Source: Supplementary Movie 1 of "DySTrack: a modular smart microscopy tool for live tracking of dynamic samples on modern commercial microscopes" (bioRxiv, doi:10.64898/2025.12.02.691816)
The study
The authors present a Python tool that links commercial microscope software to image analysis, so that the stage position can be updated automatically during live imaging. They try it on moving tissues in zebrafish and chick embryos.

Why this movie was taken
It is a test on the posterior lateral line primordium, a migratory tissue in the trunk of the zebrafish embryo. The embryo (30-36 hours post-fertilisation at mounting, anaesthetised, in agarose, 28°C) carries cldnB:lyn-EGFP, a membrane label, outcrossed to wild type; there is no experimental perturbation. By convention, embryos are mounted so that the primordium lies along the x-axis with its leading edge towards the right. Before each main scan, a low-resolution prescan is used to compute a new stage position, so the field of view itself can shift between frames. Single panel; each frame is a maximum z-projection of a confocal (AiryScan FAST) stack. The caption calls the label green, but the frames are greyscale. One frame every 5 min, 0 to 495 min. Scale bar 20 µm.

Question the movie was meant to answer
What happens to the primordium, its cells and its position in the field of view over several hours of imaging with automated stage updates?

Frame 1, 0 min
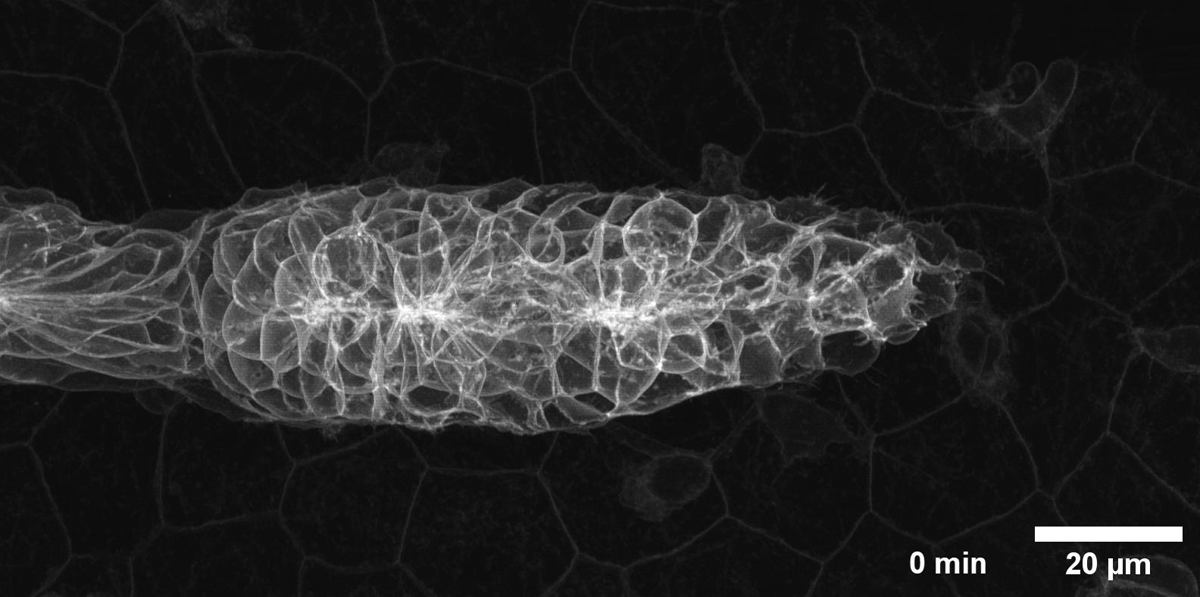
The posterior lateral line primordium is a cohesive group of roughly a hundred or more cells that migrates under the skin toward the tail, seeding the sense organs (neuromasts) of the trunk. From other work, its cells follow Cxcl12a through Cxcr4b, while Cxcr7b at the rear removes the ligand and so helps the tissue make its own gradient. Wnt activity keeps the front progenitor-like; FGF signalling behind it drives cells to constrict apically into rosettes, which are later deposited. The experiment asks whether this cycle of migration, division and deposition can be followed for hours while the stage chases the tissue.

Here the primordium is already organised front to rear. Leading cells are flatter and extend fine protrusions at the tip, whereas behind them lyn-EGFP membranes converge on bright midline foci, where the constricted apices of rosette cells crowd together. A narrowing separates the rearmost cluster, whose elongated cells radiate from another focus; it is probably a proneuromast being left behind. Two large, rounded cells within the epithelium are probably preparing to divide. The faint large polygons are overlying skin cells, which can serve as landmarks: primordium movement past them is real migration, even when the field of view shifts.

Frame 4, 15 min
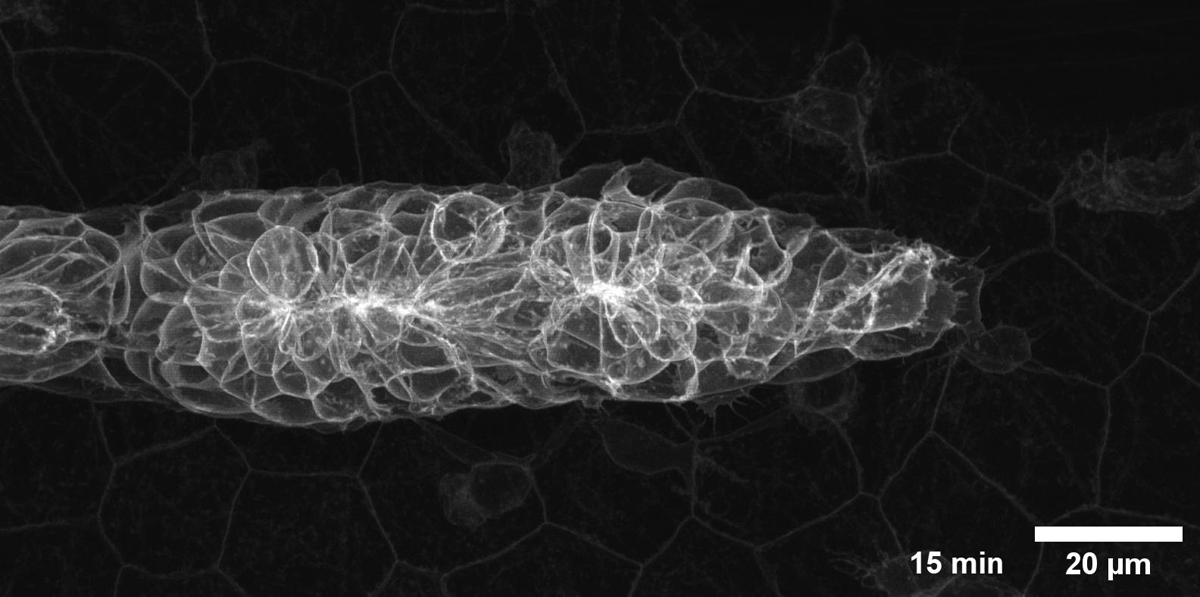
The primordium is migrating tailward as one sheet, but its front is outpacing its rear, so the tissue is being stretched. Measured against the overlying skin cells, which slide rearward through the field as the stage follows, the tip has advanced about 25 µm in 15 min (roughly 1.6 µm/min), the rear constriction only about 15 µm. The leading rosette keeps up with the tip while the next one lags, and cells between their constricted apices are drawn out lengthwise. The front, where a broad, fringed lamella is repeatedly reshaped, may pull on slower, still-adherent trailing cells, but membranes do not report force, and in other work the primordium's stress on its substrate is highest in the middle-to-rear region rather than at the tip [PMC13286361]. The neck itself still moves forward, so the rear cluster is probably slowing but not yet deposited.

Proliferation continues during migration. A further cell rounds up between the two rosettes by 5 min and stays spherical, as expected for mitotic entry. The round cell beside the leading rosette gives way by 10 min to two smaller, adjoining round cells, so it has probably divided.

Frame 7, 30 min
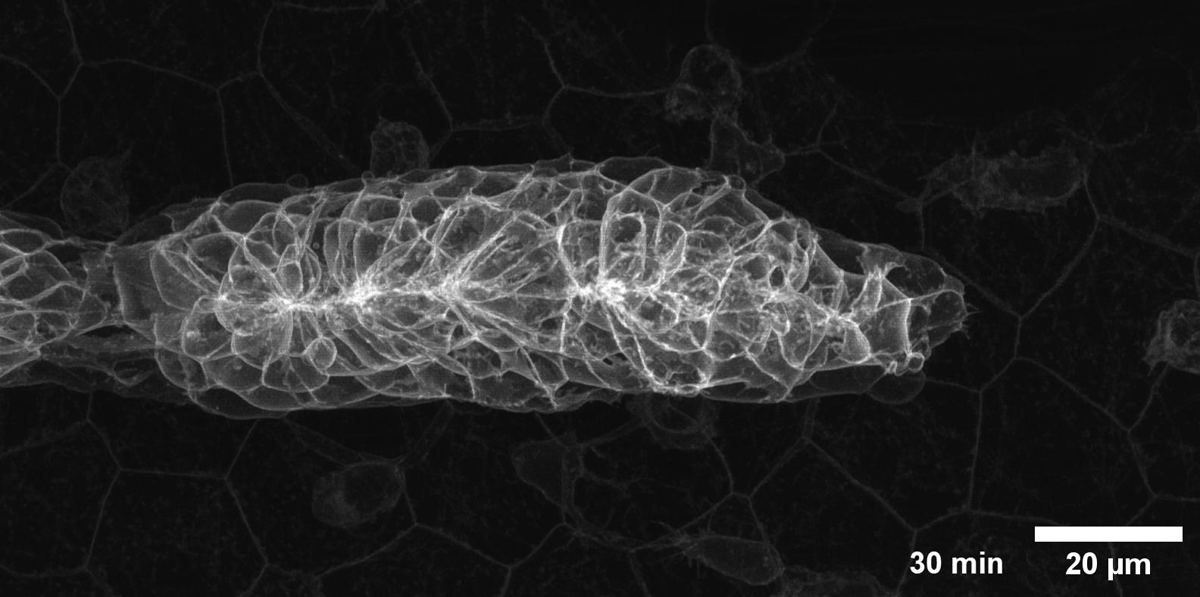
The primordium is now moving as one unit while its rear cluster falls behind, so strain has shifted from the main body to the neck. Relative to the overlying skin cells, the tip advances steadily by about 15 µm (1 µm/min, slower than before) and both rosette foci by about 17-18 µm. The earlier stretching between the rosettes has therefore stopped: trailing cells have probably caught up as the tip slowed. Between them, cells now fan toward a distinct midline focus, perhaps another apical convergence forming.

The rear cluster moves more slowly, its focus slipping out of view, and the neck has lengthened and thinned. This favours deposition in progress, although cells still bridge the two.

The round cell between the rosettes has a two-lobed outline at 20 min, consistent with cytokinesis, and no round cell remains by 25 min. The large cell at the rear rosette narrows by 25 min; without identifiable daughters, its division remains uncertain. Tip cells keep reshaping their lamella, and small round blebs edge it at 30 min.

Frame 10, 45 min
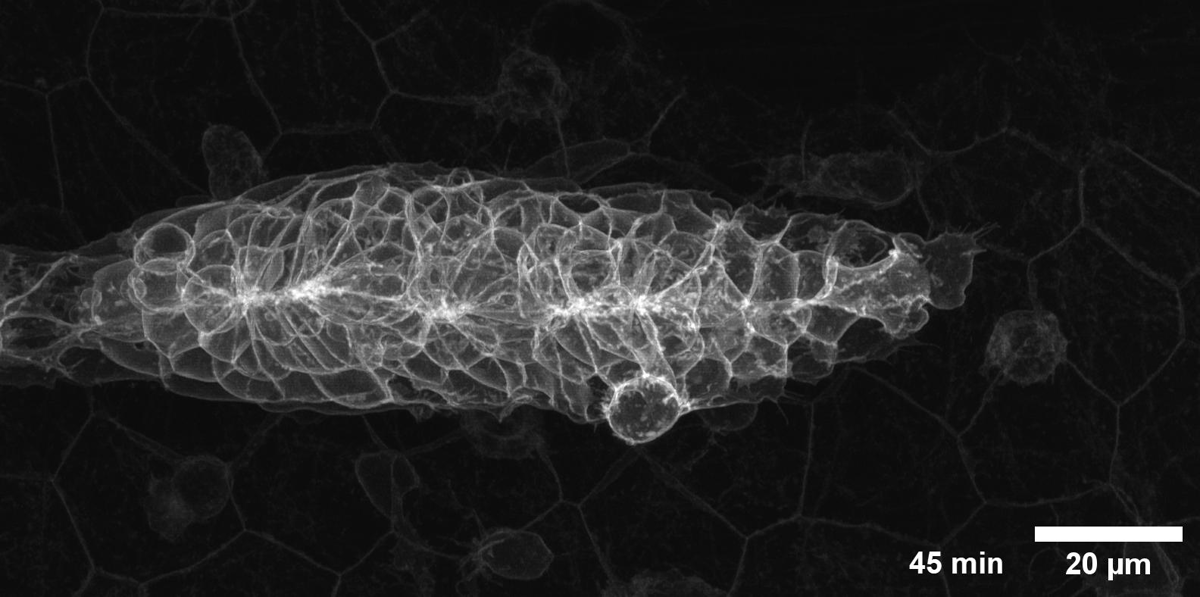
The primordium keeps migrating, but its front is again pulling ahead of its rosettes. Relative to the overlying skin, the tip gains about 25 µm (1.7 µm/min), with a flat, spiky lamella spreading ahead of it, while the leading and rear foci gain only about 16-18 µm. The front has narrowed, as expected if leading-cell traction outpaces follower movement.

Apical organisation is also being refined. The middle convergence has moved away from the rear focus and become distinct, supporting the idea of a separate rosette. Another bright focus appears just ahead of the leading one, perhaps new apical clustering or that rosette splitting.

At the lateral margin, an irregular cell at 40 min has probably become the 10 µm sphere bulging outward at 45 min, still apparently joined to the midline by a slender process. Rapid mitotic rounding is likely, though extrusion is possible. Two adjacent round cells at the rear may be daughters.

Only stretched strands now link the body to the rear cluster in view, so deposition is advancing.

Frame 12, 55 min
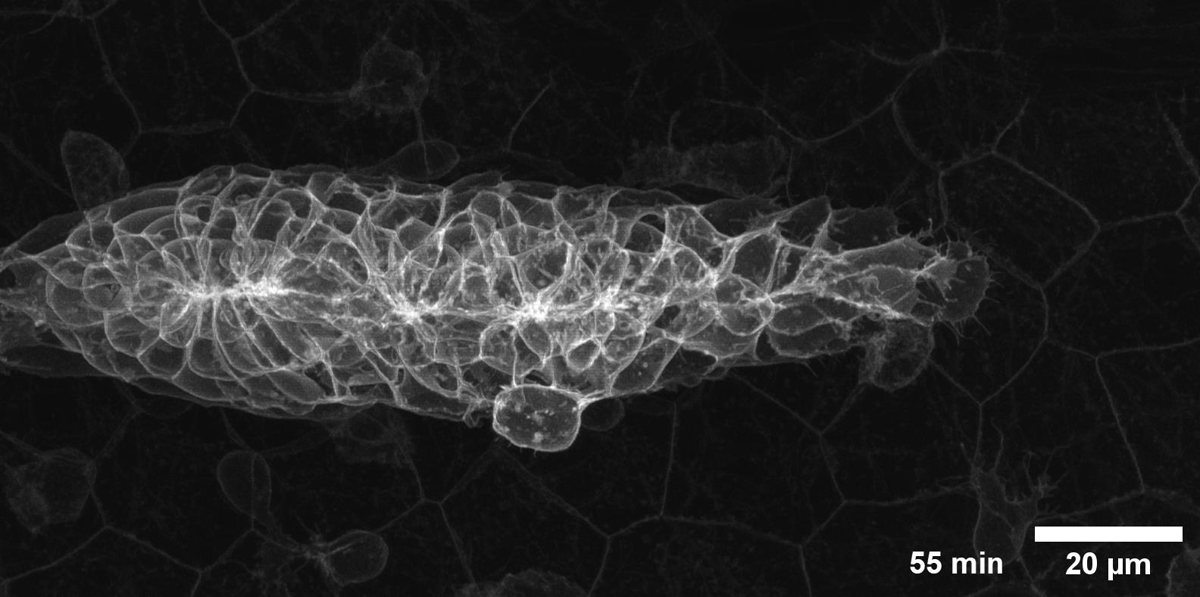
The primordium's leading cells are again outpacing the followers, so the front is stretching. Against the overlying skin, the tip advances about 20 µm in 10 min (2 µm/min), while all rosette foci gain only 12-14 µm. Tip cells lie flat and elongated beneath fringed lamellae, and cells behind them are drawn lengthwise, consistent with protrusive traction loading cell-cell junctions. The textured round cell beside the tip moves with the skin, so the primordium is passing it rather than shedding it.

The bulging marginal cell now looks mitotic rather than extruded. It stays attached while its sphere lengthens to roughly 12 by 9 µm along the migration axis, probably entering anaphase, although no furrow is visible. Its fringe of retraction fibres thins, and its link to the midline is no longer traceable. It advances only about 4 µm, slipping rearward past its neighbours, as expected if rounding weakens its traction and adhesion.

The neck has mostly left view, so deposition cannot be judged.

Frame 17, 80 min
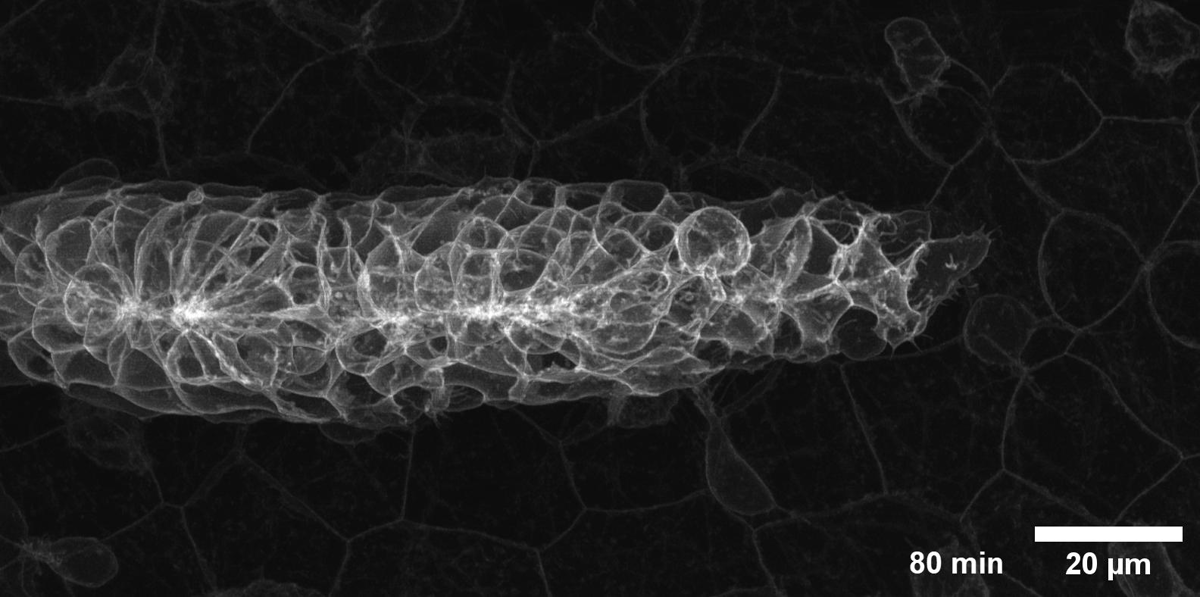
The primordium keeps migrating, with most of it now moving as a unit while its rear rosette begins to lag. Against the overlying skin, the tip advances about 36 µm in 25 min (1.4 µm/min); the middle and leading foci gain about 29-34 µm, but the rear focus only 25-26 µm. Its gap to the middle rosette widens mainly in the last 5 min, so this may be a brief stretch; no new neck has formed.

The bulging marginal cell has probably divided. By 60 min two flattened cells lie side by side within the margin, separated by an oblique, uneven boundary, arguing against extrusion and suggesting the daughters regained adhesion quickly. A round cell beneath the leading focus likewise gives way to two adjacent cells by 70 min, another probable division. Behind the tip, a cell rounds by 70-75 min and remains a 10 µm sphere, probably mitotic; enclosed by neighbours, it is carried along with them.

The leading focus and the one ahead now form a continuous midline streak, weakening the idea of a split rosette.

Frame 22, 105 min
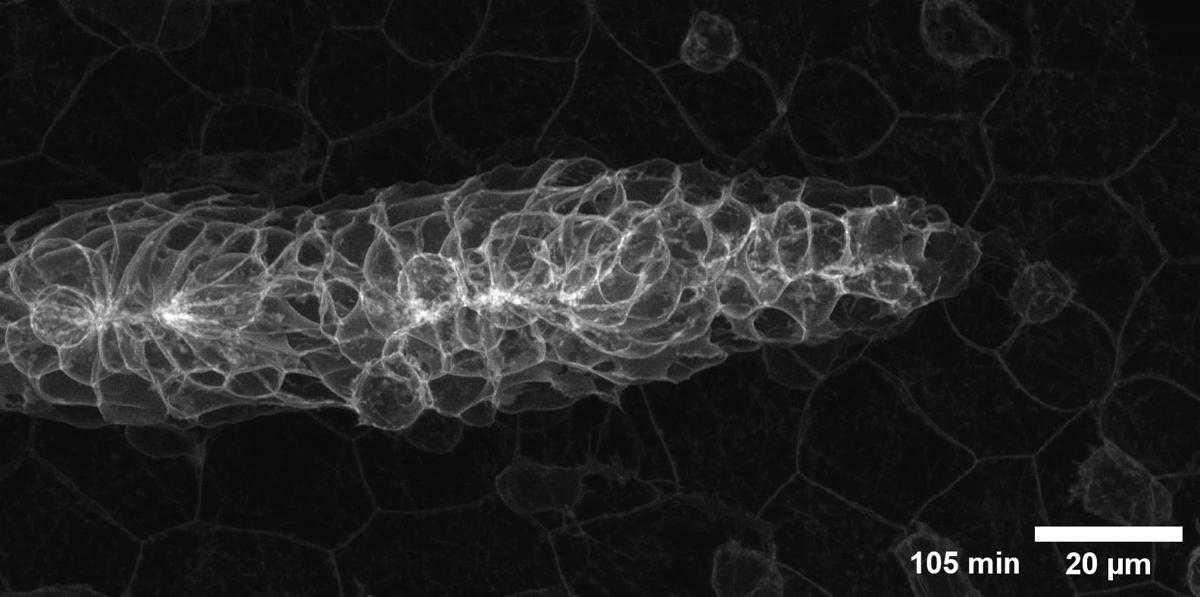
The primordium is still migrating, more slowly and with its front and rosettes nearly matched, while new apical organisation forms behind the tip. Against the overlying skin, the tip gains about 27 µm in 25 min (1.1 µm/min), the leading focus 28 µm and the rear focus 25-26 µm. Tip cells push out a flat lamella until about 100 min, but have a shorter, rounder edge by 105 min.

Ahead of the leading focus, the midline streak resolves by 90 min into a separate convergence. Curved cells fan from it through 105 min, so a nascent rosette now looks likelier than the earlier note allowed. A shallow waist at one margin and a slightly wider gap behind the middle rosette hint at the next separation, but the tissue remains broadly joined.

The sphere behind the tip divides: by 85 min two 7-8 µm daughters, together close to its volume, lie across the migration axis. By 90 min they have lost their roundness among their neighbours. A marginal cell near the middle rosette rounds up by 105 min, fringed and about 10 µm wide, probably entering mitosis.

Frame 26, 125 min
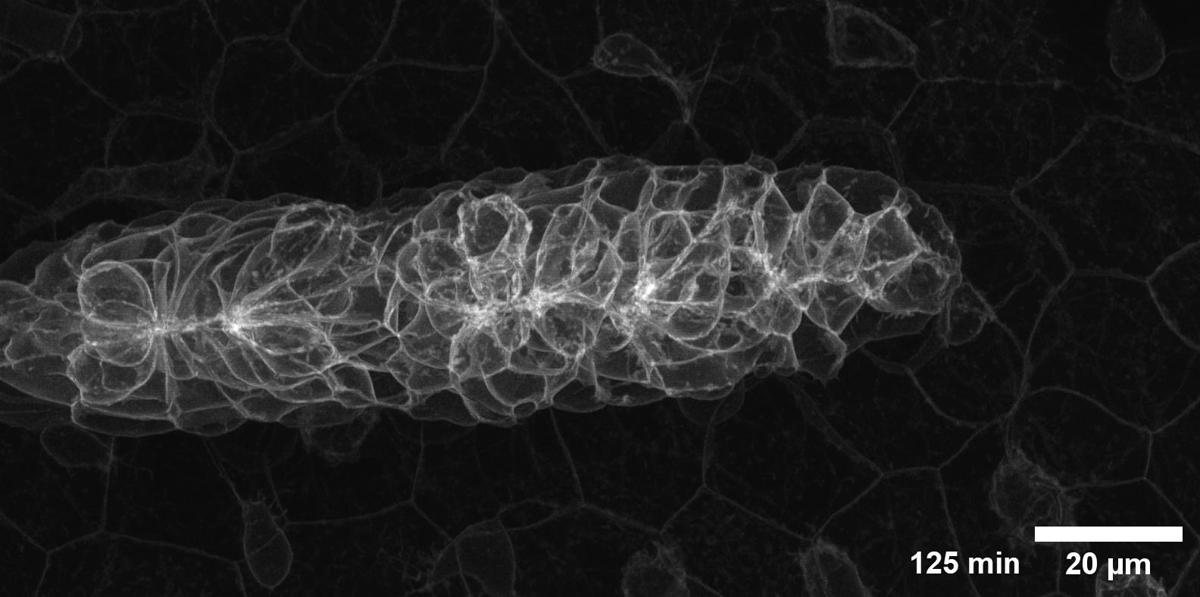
The primordium keeps migrating, but its front has slowed more than its followers, so the tissue is shortening between tip and rosettes. Against the overlying skin, the tip advances only about 10 µm in 20 min (0.5 µm/min), while the rear and middle foci gain 20-21 µm. The tip becomes blunter and broader, as expected if cohesive followers close up on leaders that have lost net traction. The tip has also reached the textured round cell ahead, but whether that cell impedes it cannot be judged.

The nascent rosette matures: by 115 min cells radiate from a compact focus that later brightens, and another convergence gathers nearer the tip, perhaps a further apical cluster or simply bunched membranes. The gap behind the middle rosette stays near 33 µm, so separation has not progressed.

The fringed marginal cell probably divides, giving two adjacent round cells by 110 min that then flatten. A sphere above the middle rosette is lost after 115 min; a large rounded cell beside its former position may be a daughter or a neighbour.

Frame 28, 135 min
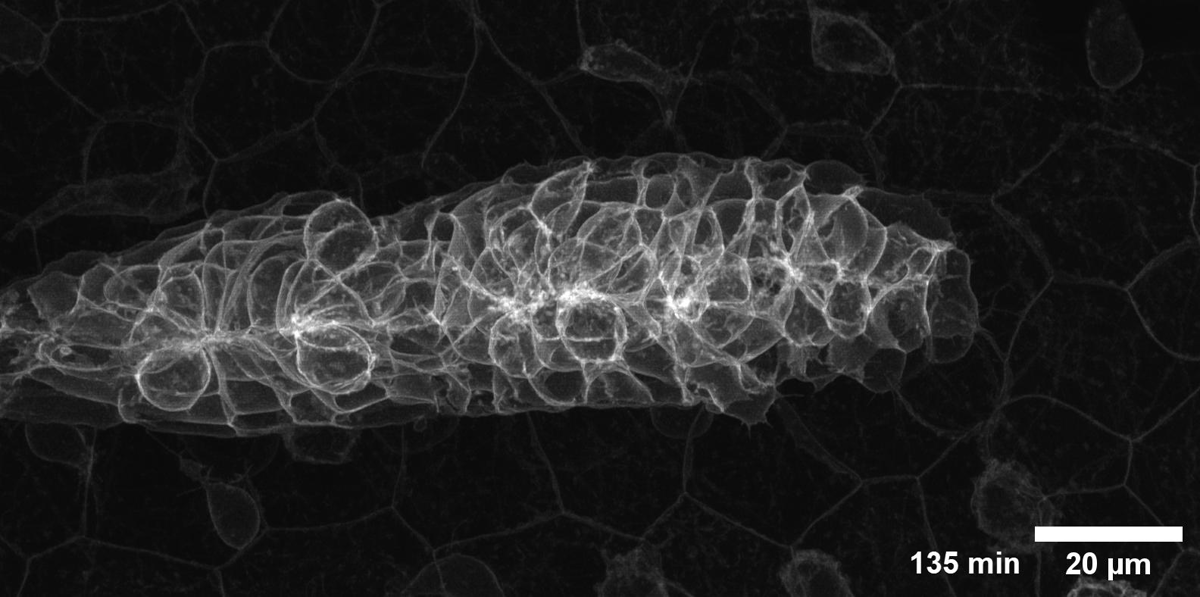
The primordium is still compacting from the rear: followers close up on leaders making little headway. Against the overlying skin, the tip gains only about 5 µm in 10 min (0.5 µm/min), the nascent, leading and middle foci 7-8 µm, and the rear focus 11-12 µm. The rear-to-middle gap therefore shrinks from 33 to about 30 µm, so cohesion is currently outweighing the incipient separation. The blunt tip is spreading around the textured round cell. Behind it, a lower-margin cell has a spiky lamella by 135 min, suggesting followers also generate traction. The convergence nearest the tip persists with cells arranged around it, favouring genuine apical clustering over bunched membranes.

Four cells are spheres of about 9-10 µm, probably entering mitosis: one at each of the rear rosette's paired foci, one at the upper margin and one beneath the leading focus. All but the marginal cell lie against the midline apices, as expected for epithelial cells that round up apically. A line crosses the cell beneath the leading focus off-centre, but without a furrow it may be a neighbour's overlapping membrane.

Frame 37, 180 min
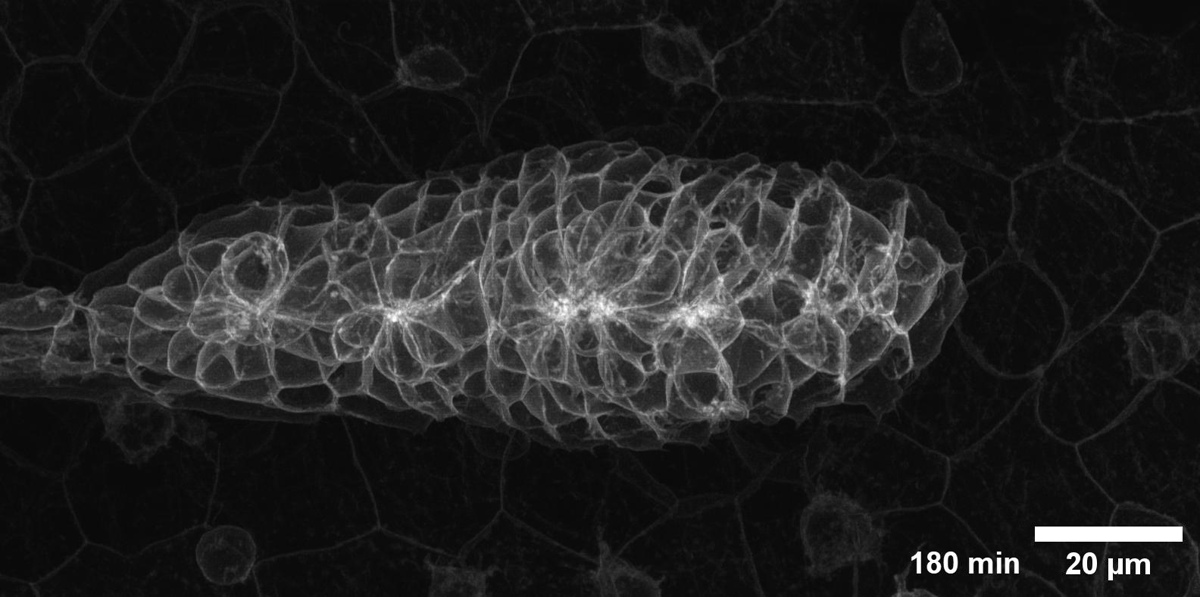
The primordium continues to compact at its front while its rear rosette splits in two. Over 45 min, measured against the overlying skin, the tip gains only 21-24 µm (0.5 µm/min, with a brief lamellar surge at 165 min), the front and middle foci 25-32 µm and the rear focus about 37 µm. The rear-to-middle gap therefore closes from about 29 to 23 µm as the tissue broadens, although a curved transverse seam still marks a rosette boundary. The middle and leading foci draw from about 8 to 5 µm apart and may be merging; in other work, stalled leaders let neighbouring rosettes fuse [PMC12190344].

At the rear, the paired foci part from about 12 µm at 135 min to 19-20 µm from 165 min. The hindmost focus gains only about 32 µm and gathers its own radiating cells, so it is probably the next rosette to lag. Behind it the tissue's end, now back in view, rounds off onto a thin strand, probably interneuromast cells. No cluster follows in the stretch visible, which supports deposition of the earlier rear cluster outside the field.

The sphere at the rear focus is replaced by two adjacent round cells by 140 min, and the one at the hindmost focus by 145 min, both probable divisions. Two round cells also lie beneath the leading focus, but their parentage is less certain. By 180 min, a cell at the hindmost rosette has rounded up, perhaps entering mitosis.

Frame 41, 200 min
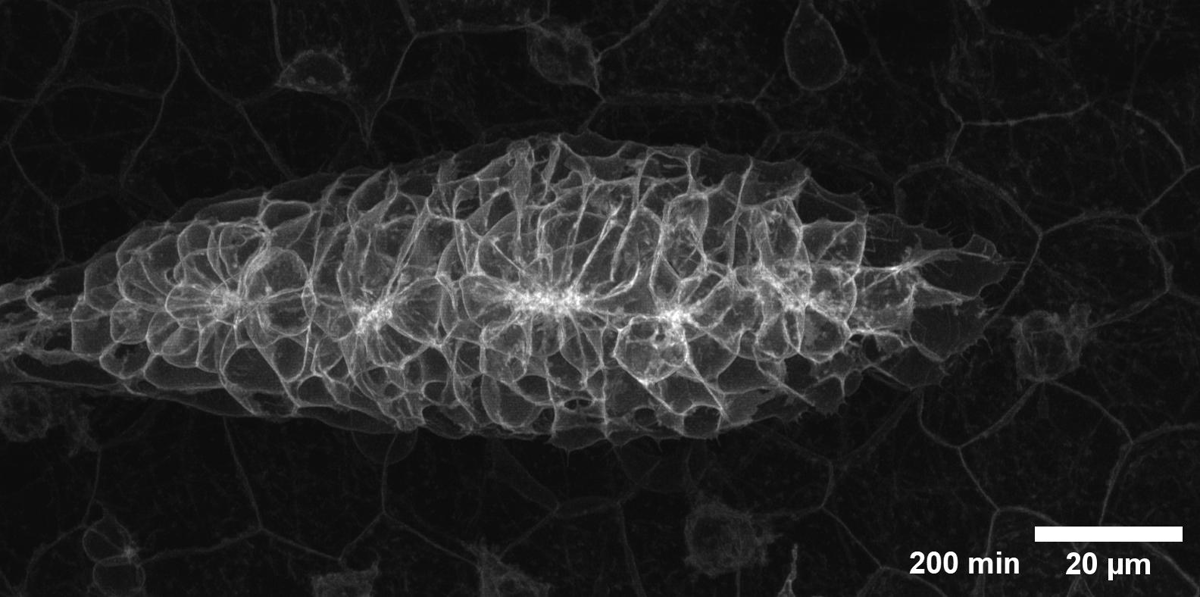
The primordium has switched from compaction back to extension, led by the tip. Against the overlying skin, the tip gains about 21-22 µm in 20 min (1.1 µm/min, about twice its recent rate), while all midline convergences gain only 12-14 µm. The blunt front sends out a small point by 185 min, then a broad, spiky lamella, and tapers behind it. Leaders have probably regained net traction, though what released them cannot be seen. Followers now move at similar speeds, so the closing of the rear-to-middle gap has nearly stopped.

The middle and leading foci now form one continuous midline streak with cells fanning from it, strengthening the idea of a merged, elongated rosette.

The sphere at the rearmost rosette is lost by 195 min without identifiable daughters. A textured cell beneath the nascent focus rounds up to about 10 µm by 195-200 min, perhaps entering mitosis. Outside the primordium, a round cell in the skin is replaced by two adjacent smaller cells by 190 min, a probable division.

